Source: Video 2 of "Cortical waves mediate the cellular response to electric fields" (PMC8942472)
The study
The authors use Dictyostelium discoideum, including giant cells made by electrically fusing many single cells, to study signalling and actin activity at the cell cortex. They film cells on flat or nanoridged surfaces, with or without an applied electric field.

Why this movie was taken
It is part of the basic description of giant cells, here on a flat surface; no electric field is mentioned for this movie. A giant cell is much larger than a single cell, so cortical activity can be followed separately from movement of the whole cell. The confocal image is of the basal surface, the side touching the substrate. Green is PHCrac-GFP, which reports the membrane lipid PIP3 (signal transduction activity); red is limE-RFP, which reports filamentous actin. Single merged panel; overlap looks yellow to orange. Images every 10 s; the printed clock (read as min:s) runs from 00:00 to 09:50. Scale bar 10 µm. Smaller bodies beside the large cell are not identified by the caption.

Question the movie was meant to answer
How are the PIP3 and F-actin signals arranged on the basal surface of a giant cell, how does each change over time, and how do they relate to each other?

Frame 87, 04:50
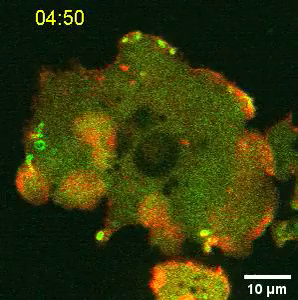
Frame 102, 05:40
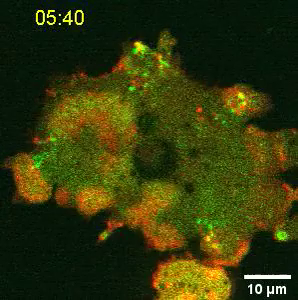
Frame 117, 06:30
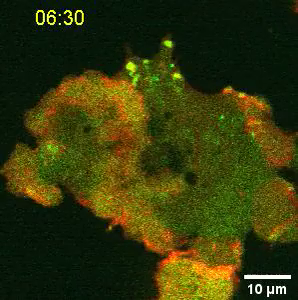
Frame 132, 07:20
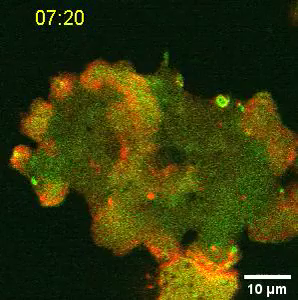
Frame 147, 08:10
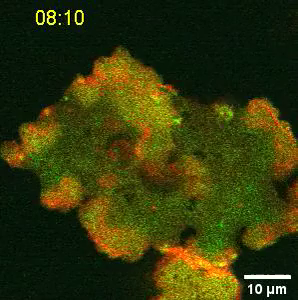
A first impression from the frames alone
Long-rested half of the cortex is not re-invaded, although active marginal patches border it. Seen: after the main band clears (about 04:10-04:30), most of the interior on this side stays quiescent to 09:50. In the same period, the opposite half fires repeatedly, in places after only one to two quiet minutes. Active patches persist at the main-wave margin (for example 04:50-08:10) and border this quiet cortex, yet they hardly spread inward until the small inward spread at the end. Established: in a simple excitable sheet, longer-rested membrane should be the easiest to excite. Inference: one half of a continuous cell may have acquired a higher threshold or a lasting inhibited state, or its base may have poorer substrate contact. The notes treat refractoriness as short and variable but do not address this long half-cell asymmetry. The cell also reaches the image border on this side, so part of the margin is unseen.

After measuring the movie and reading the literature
Quiet half-cell is mostly waiting for a wave
In one giant amoeba, one side stayed quiet for minutes after a wave crossed it, but a second strong wave then entered its inner part at normal speed, so that part was not switched off; the outer part was never tested by a strong wave.

The question was whether half of a giant cell becomes lastingly hard to excite after a wave crosses it. In this one cell the impression is partly right. After the first band reached the right margin, a broad interior strip stayed free of F-actin and PIP3 waves for minutes while the left half fired strongly. After 300 s of rest, 0.49 of right pixels were still quiet against 0.17 on the left. Similar brightness and texture of quiet cortex on both sides make gross defocus unlikely.

Two parts fail. The inner strip is re-entered by a second strong band from the left, reaching x 200-210 by 590 s. And the left half had its own silence earlier; the halves alternate, r = -0.79. The movie covers about one such cycle.

The key test asked how often quiet pixels beside a front fire within 20 s, by time since last firing. Pooled over the right half the chance rises from 0.09 to 0.68, near the left value of 0.73. Splitting by source narrows this. Beside the second band the longest-rested cortex fires at 0.73. Beside right-marginal patches it fires at only 0.45 (0.23-0.63), below but overlapping the left near-margin value of 0.61. So the reader was right that marginal patches barely spread inward. The reader's explanation, a lastingly inhibited half, is not supported for the inner part: one of one strong band entered it at 3.4-4.6 um/min, as fast as the first band. The outer strip was never reached by a strong band, so its threshold is untested.

Two things are seen that could account for the quiet. Few fronts were near: 3-12% of rested right interior touched one. And marginal patches were PIP3-poor, 1.05-1.23 times quiet level against 1.42-1.57 on the left. But PIP3 does not explain everything. A right-side penalty remains in a logistic fit, and marginal patches did not advance better as their PIP3 rose with time. Cause is therefore inferred; slower recovery near the margin, local inhibitor or edge geometry remain possible.

Published work covers the general behaviour. Giant-cell waves stop on their own, spread asymmetrically and trail refractory zones (PMC6413885); points on the attached surface switch irregularly or with periods near 5 minutes (PMC2851664). The source paper names refractoriness but was not found to analyse this cell. In Video 10, 44% of interior pixels stayed quiet for 10 minutes before the field, but the rest-time curve did not repeat there. The finding is best treated as ordinary.

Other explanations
A. Lasting inhibited or high-threshold half, about 8%. Against: the inner right cortex was invaded at normal speed by 1 of 1 strong band. For: residual right penalty and poor marginal advance.
B. Slower or local recovery, or inhibitor spread, near the right margin only, about 20%. For: right is lower at 140-200 s (0.42, interval 0.27-0.57, vs left 0.73, 0.62-0.82), marginal chance does not reach left level, outer windows silent to the end. Against: not separable from weak patches, margin geometry or the cell leaving the image.
C. Poor contact or focus on the right, about 5%. Against: quiet right and left have similar red (60.9 vs 63.3 at 420 s; 55.5 vs 54.6 at 540 s), green and texture. Confocal brightness is a weak test of contact.
D. Weak waves missed, about 2%. Against: separate channels show none crossing the silent strip; the same threshold detects both bands. Activity without PIP3 or actin would be unseen.

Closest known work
Nearest: PMC6413885 (Miao 2019, passages opened): same giant-cell basal PHcrac/LimE waves; trailing refractory zones, annihilation, waves that 'can also stop on their own', limited range and asymmetric spread set by threshold; lowering PIP2 makes waves spread without stopping. Left as new: only a rest-time measurement of front advance in one cell, not found in the passages read.
PMC2851664 (Gerisch 2010, passages opened): each point of the attached surface switches state in variable sequences, irregular or with periods of about 5 minutes; waves need PI3-kinase. Rest lengths here fit that scale.
PMC8479871 (Hoerning 2021, passages opened): PIP3 waves pinned and guided by the contact perimeter, in actin-inhibited single cells.
PMC8942472 (source, opened in part). PMC11079865, PMC3199247, PMC6432713: abstracts only. Gerhardt 2014 (giant cells) was not found by search.

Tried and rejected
Lasting inhibition of the whole half: rejected, because a second band enters the inner part at normal speed. My earlier reading that all long-rested right cortex matches the left: narrowed, because the match comes from the second band, not from marginal patches. Weak PIP3 as the full explanation: rejected (half effect -0.51 to only -0.40; uneven trend within marginal patches). Video 10 as replication of the curve: failed at long rest. First-band speed in the top row strip: unusable, edge finder hit the window limit.

